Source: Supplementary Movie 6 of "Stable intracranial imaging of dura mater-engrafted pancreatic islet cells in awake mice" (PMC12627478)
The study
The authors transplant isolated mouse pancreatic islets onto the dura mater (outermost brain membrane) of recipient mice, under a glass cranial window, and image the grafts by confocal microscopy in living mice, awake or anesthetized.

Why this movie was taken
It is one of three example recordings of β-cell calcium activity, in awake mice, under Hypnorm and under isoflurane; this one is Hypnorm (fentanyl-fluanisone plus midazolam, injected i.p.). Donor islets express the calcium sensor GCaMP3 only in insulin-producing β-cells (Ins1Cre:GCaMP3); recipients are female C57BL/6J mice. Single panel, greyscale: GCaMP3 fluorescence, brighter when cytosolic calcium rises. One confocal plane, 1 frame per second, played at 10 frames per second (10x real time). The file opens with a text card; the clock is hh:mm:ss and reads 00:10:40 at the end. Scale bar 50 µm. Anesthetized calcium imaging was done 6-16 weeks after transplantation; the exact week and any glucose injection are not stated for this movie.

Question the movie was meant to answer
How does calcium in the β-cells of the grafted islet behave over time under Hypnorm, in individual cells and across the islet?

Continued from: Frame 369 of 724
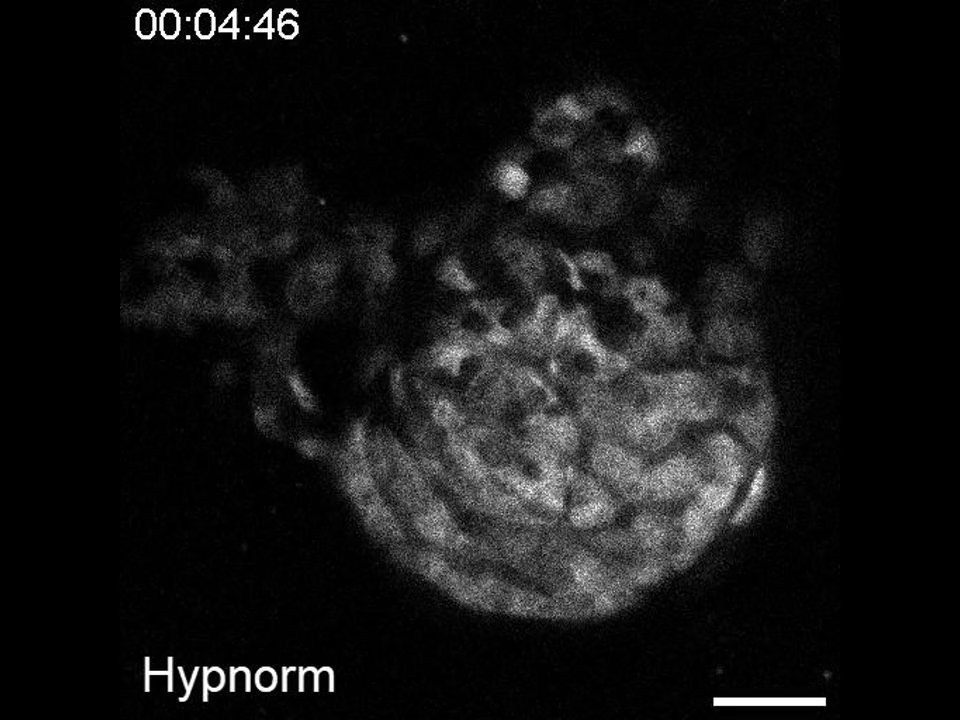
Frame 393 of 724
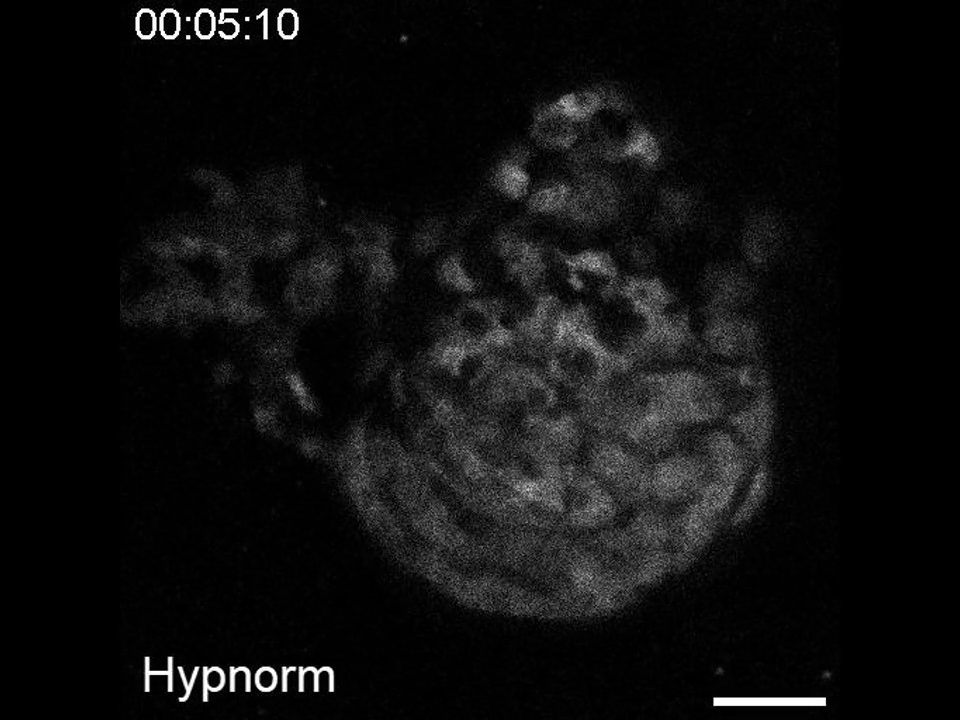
The main body's β-cells have left their second high-calcium phase and are back near a low, interburst level. GCaMP3 drops steeply between 4:46 and about 4:54, then drifts down more slowly to 5:10. In other mouse islet work, a fast fall followed by a tail reflects calcium channels closing on repolarization, then the ER slowly releasing stored calcium while plasma-membrane pumps export it; that may apply here, although cells switching off at slightly different times would also blur the decline. Insulin release is probably easing too, but it is not measured.

The thin cell at the flank edge and the bright round cell dim with the body, whereas other cluster cells were already low. The extension's regular pulses, last clear at 4:42 to 4:44, now stop, so both its fast and slow rhythms are nearly silent. Cells around the dark gaps keep more signal than the lower rim, perhaps through a higher baseline. A small cell beside one gap brightens from about 5:06 to 5:10 while its neighbours keep falling, a local calcium rise within a single cell.

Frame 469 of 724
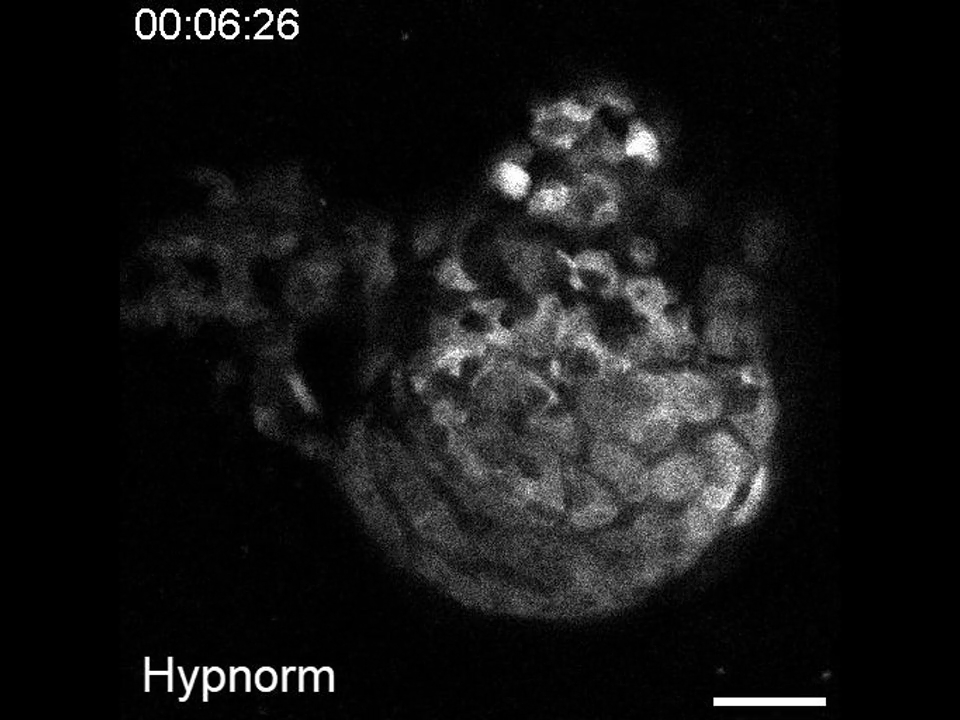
The main body's β-cells stay in low calcium until about 6:02, then begin a third high-calcium phase that is visible by 6:14 and strong at 6:26. Two brief pulses, at 5:46 and 5:58, come first, clearest in the thin flank-edge cell, as before the second phase. The quiet phase lasts well over a minute, longer than the previous one, so this cycle has stretched to roughly two and a half minutes. Slower recovery of ATP/ADP, perhaps from changed glucose supply or drug action, could delay K-ATP closure, but ordinary cycle-to-cycle variation is possible.

The cell beside the small cluster again leads, rising from 5:14 to 5:22 and fading by 6:14. The cluster follows from about 5:40, including the bright round cell; then the thin flank-edge cell and the flank rise, and the cells around the dark gaps surge, with the lower rim lagging. The first cell's longer lead argues against it being a simple trigger. The small cell by the gap peaks near 5:22 and drops by 5:34 while its neighbours stay low. The extension stays silent for about a minute, then resumes faint pulses every 12 to 14 s from 5:46.

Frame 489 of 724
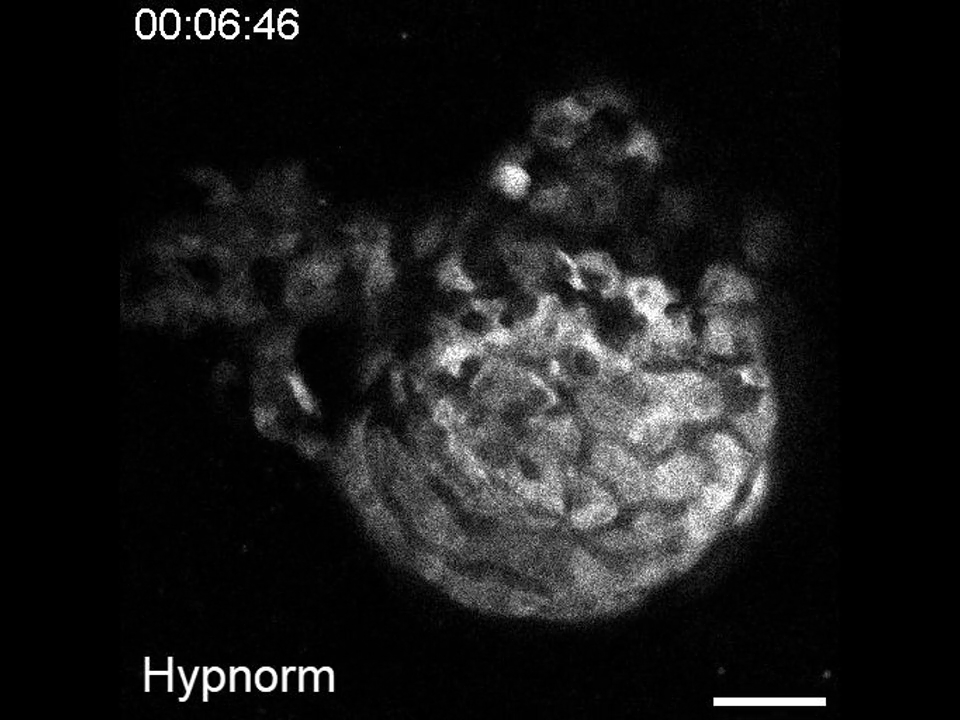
The main body's β-cells complete their third high-calcium recruitment while the small cluster is already leaving its own. GCaMP3 climbs gradually through 6:46 in the centre, then in the lower rim, again last, and strengthens further in the ring-shaped cells around the large dark gap. The repeated order supports lasting regional differences in excitability, coupling or glucose supply.

Several cluster cells fade after about 6:34, most steeply between 6:38 and 6:46, including the pair beside the bright round cell, which itself stays high. The cluster therefore repolarizes while the body still rises, a wider separation than in the second cycle, when their exits nearly overlapped. Gap-junction current between the two is probably too weak to hold their phases together.

The thin flank-edge cell, an early riser, stays high. The upper-flank cells brighten from about 6:30, and so does the extension, most clearly in its cells nearest the body, where signal roughly doubles by 6:46. Its pulses now rise from a lifting baseline, so after missing one cycle the extension is rejoining the slow phase almost together with the body.

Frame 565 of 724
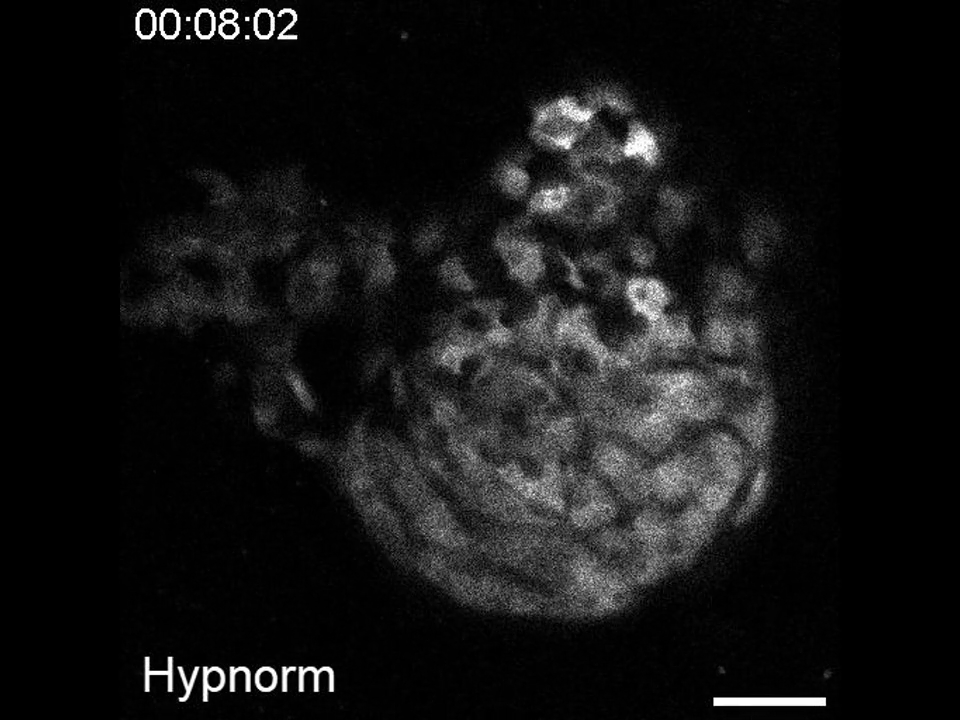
The main body's β-cells hold their third high-calcium phase much longer than before, about 90 s against about 50 s, and only leave it between 7:50 and 8:02. The lower rim keeps gaining until about 7:24. In other mouse islets, longer active phases often accompany higher glucose, but glucose is not measured here, and the preceding quiet phase was long too. At the exit, the centre dims steeply while the ring-shaped cell beside the large gap stays bright.

The small cluster starts its next cycle before the body has finished: several cells rise from about 7:30 and are bright by 8:02. Their opposite changes rule out a simple loss of light and show weak phase locking. The cell beside the cluster, which led in earlier cycles, now rises along with it. The bright round cell instead stays high until about 7:38, then falls slightly ahead of the body, so it no longer follows its cluster neighbours.

The extension shares the body's slow phase this time, from about 6:36 until a drop at 7:42 to 7:44, with pulses still riding on it. It ends roughly 15 s before the body does.

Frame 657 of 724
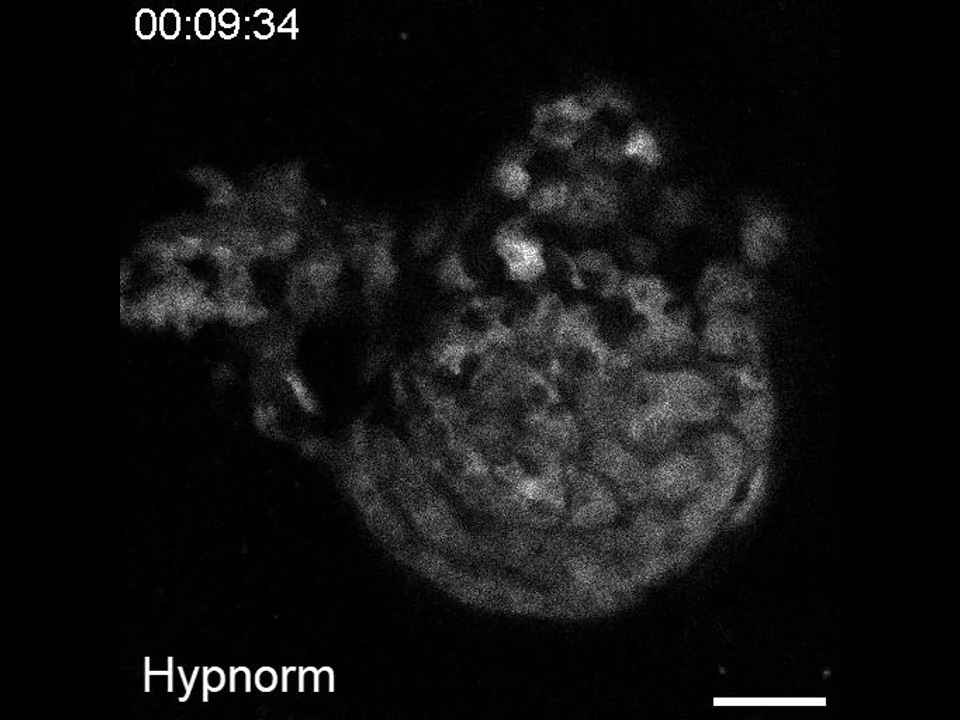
The main body's β-cells finish their third phase and stay in low calcium for more than a minute. They fade further by 8:18, the ring-shaped cell beside the large gap following by about 8:34. Brief pulses at 9:06 and 9:24 cross much of the body, and a slight rise around the gaps and flank at 9:34 may begin a fourth phase; if so, the cycle has stretched beyond three minutes.

The small cluster's cells instead stay high until about 9:02 and fall together by 9:18, so they complete an active phase almost opposite to the body's. They seem coordinated among themselves but only weakly coupled to it. One cell between the two rises sharply from 8:34 and stays high after the cluster has dropped. The bright round cell flashes at 8:50, 9:06 and 9:24; the last two coincide with the body's pulses, so brief signals may still be shared.

The extension does not brighten steadily: from 8:36 its cells pulse together every 12 s, each pulse generally stronger than the last, while an outlying cell near the upper flank climbs more slowly. Its fast bursting is building up as the body rests.

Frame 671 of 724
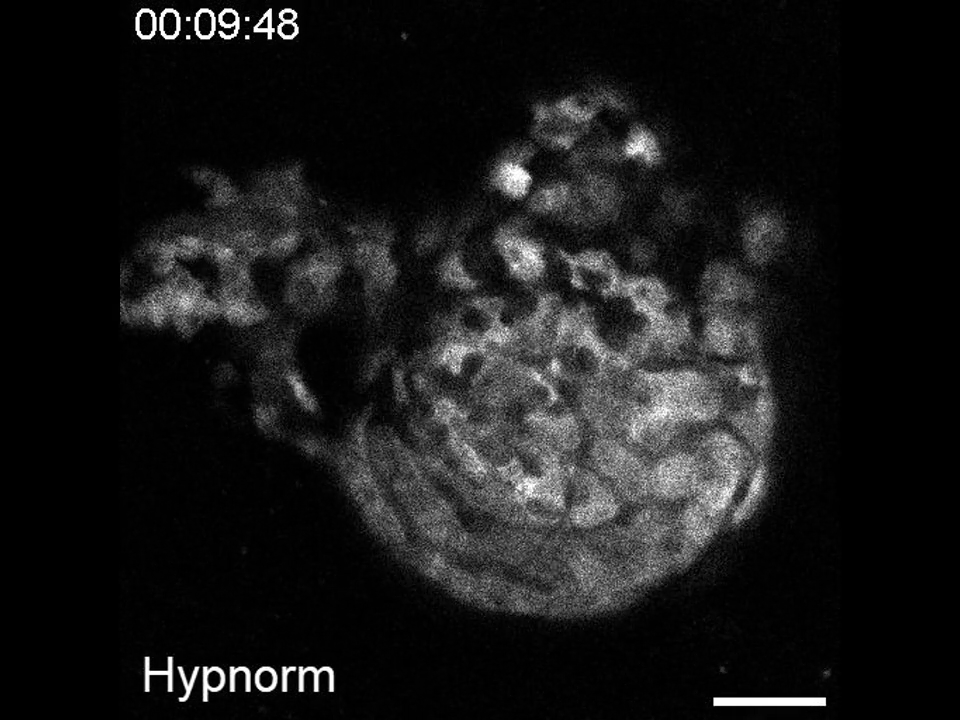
The main body's β-cells are entering a fourth high-calcium phase, so the slight rise at 9:34 was its beginning. GCaMP3 climbs over about 14 s, around the dark gaps, in the flank and in patches of the centre, while the lower rim again gains later. That points to lasting regional differences, with excitable cells reaching threshold first. Onsets have spread from about two to roughly two and a half and now over three minutes apart. The oscillation is slowing, probably because the metabolic cycle that closes K-ATP channels takes longer, though the cause is not measured.

The bright round cell rises with the body, clearly by 9:42, while its cluster neighbours have hardly begun. It may be linked to the body outside this plane, or only share its timing. The extension climbs too: its 12 s pulses no longer fall back to baseline, and its signal rises across most of its cells, so it enters this slow phase in step with the body, as in the third cycle. The cell between cluster and body stays high without rising further, which argues against a general gain in light.

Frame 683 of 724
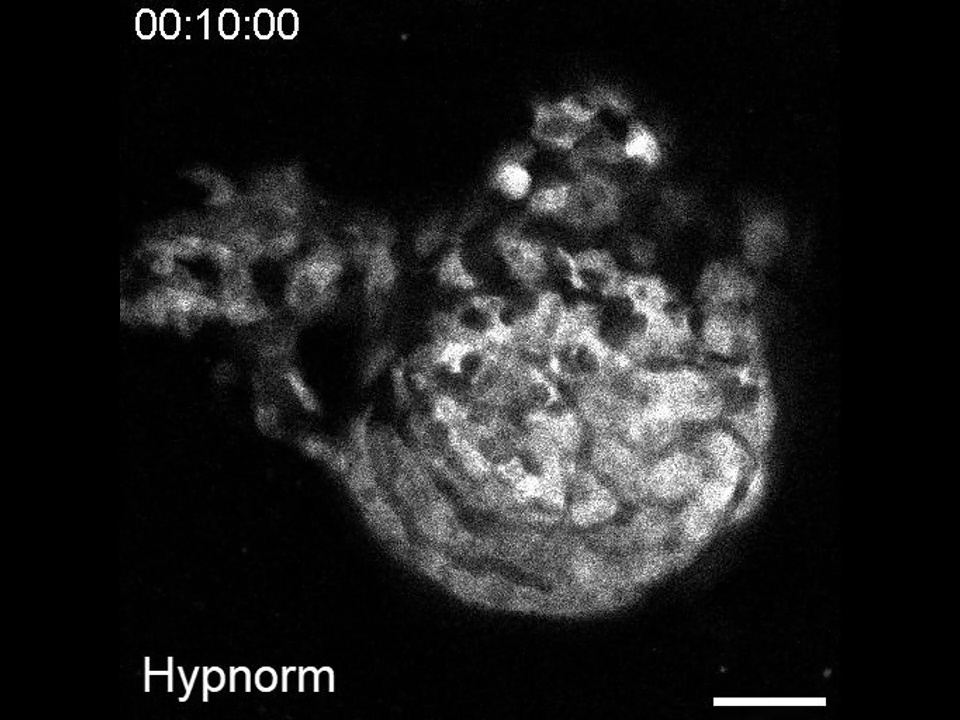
The main body's β-cells are still being recruited into their fourth high-calcium phase, and the rise is again gradual. GCaMP3 strengthens through 10:00 around the dark gaps, along the flank and in the centre, while the lower rim lags by several seconds. Cells at different distances from threshold probably depolarize in turn, with calcium building up during bursting, since no sharp wave crosses the islet.

The small cluster is also starting a new phase: the cells beside the bright round one, those at the outer edge and, less strongly, the others brighten by 10:00. It now rises with or just after the body, having earlier led it, so two weakly coupled rhythms are probably drifting past each other. The cluster's onsets remain roughly 1.8 to 2.3 minutes apart, so the body's slowing is harder to explain by blood glucose or anesthetic depth alone; local perfusion or metabolism may differ.

The cell between them now fades as both rise. The extension keeps climbing with the body, most in the ring-shaped cell nearest it, so for the moment all three regions are active together.

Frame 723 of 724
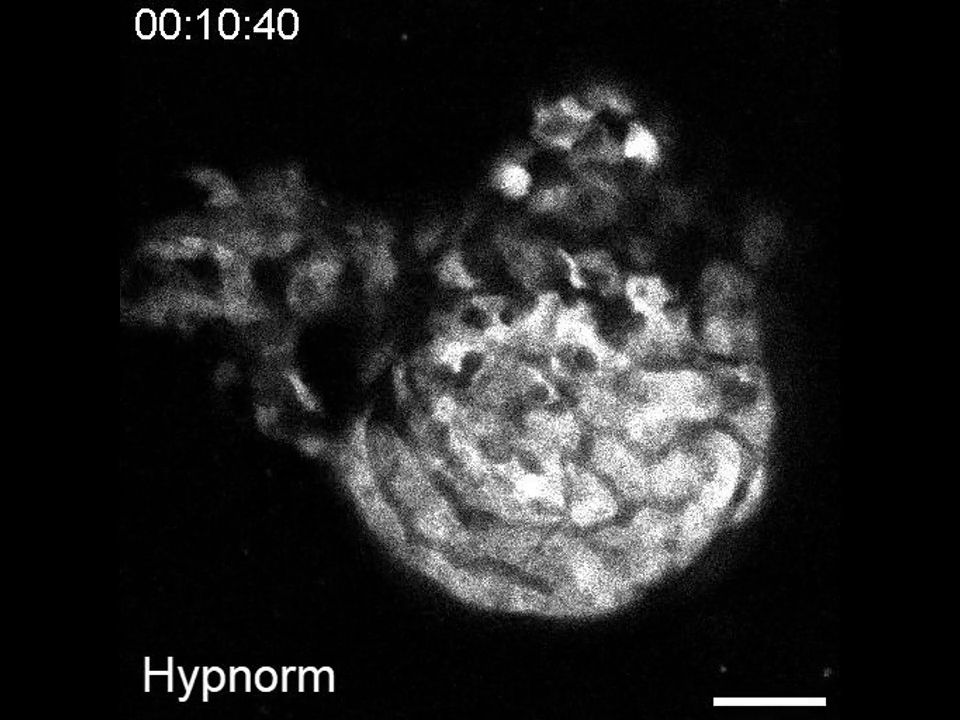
The main body's β-cells complete their fourth recruitment and are still in high calcium when the recording ends, so this phase's length stays unknown. The flank and the ring-shaped cells level off by about 10:08 and the other cells around the dark gaps by about 10:26, while the lower rim keeps gaining toward 10:40. The rim has again followed late, probably because its cells reach threshold later or accumulate calcium more slowly.

The extension peaks with the body until about 10:26, then falls back by roughly a fifth. Cells at the upper flank also ease after 10:14, and the cell between body and cluster keeps fading, so extra light cannot explain the rim's rise. In the small cluster, the cell beside the bright round one and its ring-shaped neighbour dim from about 10:08, while the outer-edge cells stay bright, so its members start together but leave separately.

Under Hypnorm, this graft therefore keeps slow β-cell oscillations that are coordinated within regions but drift in and out of step across the graft, possibly because gap-junction links between regions are weak. Without glucose measurements, the drug's own contribution cannot be separated.

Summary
Β-cells in this dura-grafted islet show slow calcium oscillations throughout the Hypnorm recording, with faster pulses in places. From other work, glucose metabolism closes K-ATP channels, and the resulting depolarization admits calcium that triggers insulin release; metabolic cycling and calcium clearance end each phase. Connexin-36 gap junctions coordinate neighbours. GCaMP3 reports only the calcium step here.

The main body was leaving a phase at 10 s and was low at about 40-70 s. It was then high from roughly 1:40 to 2:40, 3:40 to 4:45 and 6:14 to 7:55, and again from about 9:34 until the end at 10:40. Each rise built over tens of seconds: cells around the dark gaps rose early and the lower rim late, without a sharp front. Intervals between onsets lengthened from about 2.1 to 2.7 to 3.4 minutes. The small cluster cycled about every 1.8-2.3 minutes, so it first led the body, became nearly opposite to it around 8:15-9:05, and rose with it again near 9:55. The loose extension joined the body's first, third and fourth phases but skipped the second; for long stretches outside its slow phases its cells pulsed together every 12-13 s.

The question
The movie answers the question partly. Individual β-cells repeatedly rise and fall over minutes, and cells within the main body are recruited into shared phases with staggered onsets and exits. Across the whole graft, synchrony is intermittent. At 2:00 (frame 203) and 10:00 (frame 683) body, cluster and extension are all active; at 4:12 (frame 335) the body is high while the extension is low; at 8:36 (frame 599) the body is low while cluster cells are bright.

The awake companion recording appears to show the same graft. There the body cycles steadily about every 2.5 minutes, the cluster starts within seconds of it and ends earlier, and the extension leads by about half a minute. Under isoflurane the graft, in a different plane, cycles about every two minutes with its regions closer together. Hypnorm therefore does not abolish the oscillation, but this recording is less regular. Single recordings, without glucose readings or known order, cannot show that the drug is the cause. One plane and one sample per second also leave spikes and three-dimensional coupling unresolved.

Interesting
The body's cycle lengthens while the cluster's does not, so the two drift apart. Their near-common onsets when awake argue against wholly unlinked oscillators; coupling may be weak enough to slip. I am confident of the drift, not of its cause. Volumetric imaging, local photostimulation and flow imaging with glucose clamping could test it.

The extension's 12-13 s pulses match the fast oscillations of about five per minute known in mouse islet slices (PMC8021717). They stop from about 4:45 to 5:45 and build up before the fourth slow phase, and brief pulses also precede the body's second to fourth phases. Bursts that fail until metabolism sustains them are a likely guess; voltage imaging or K-ATP manipulation would test it.

The lower rim lags the gap cells in every recruitment, by roughly 6-22 s, but by only a few seconds in the awake recording. The order here is quite secure; lower excitability, weaker coupling or poorer perfusion are guesses. Vessel labelling with glucose steps could separate them.

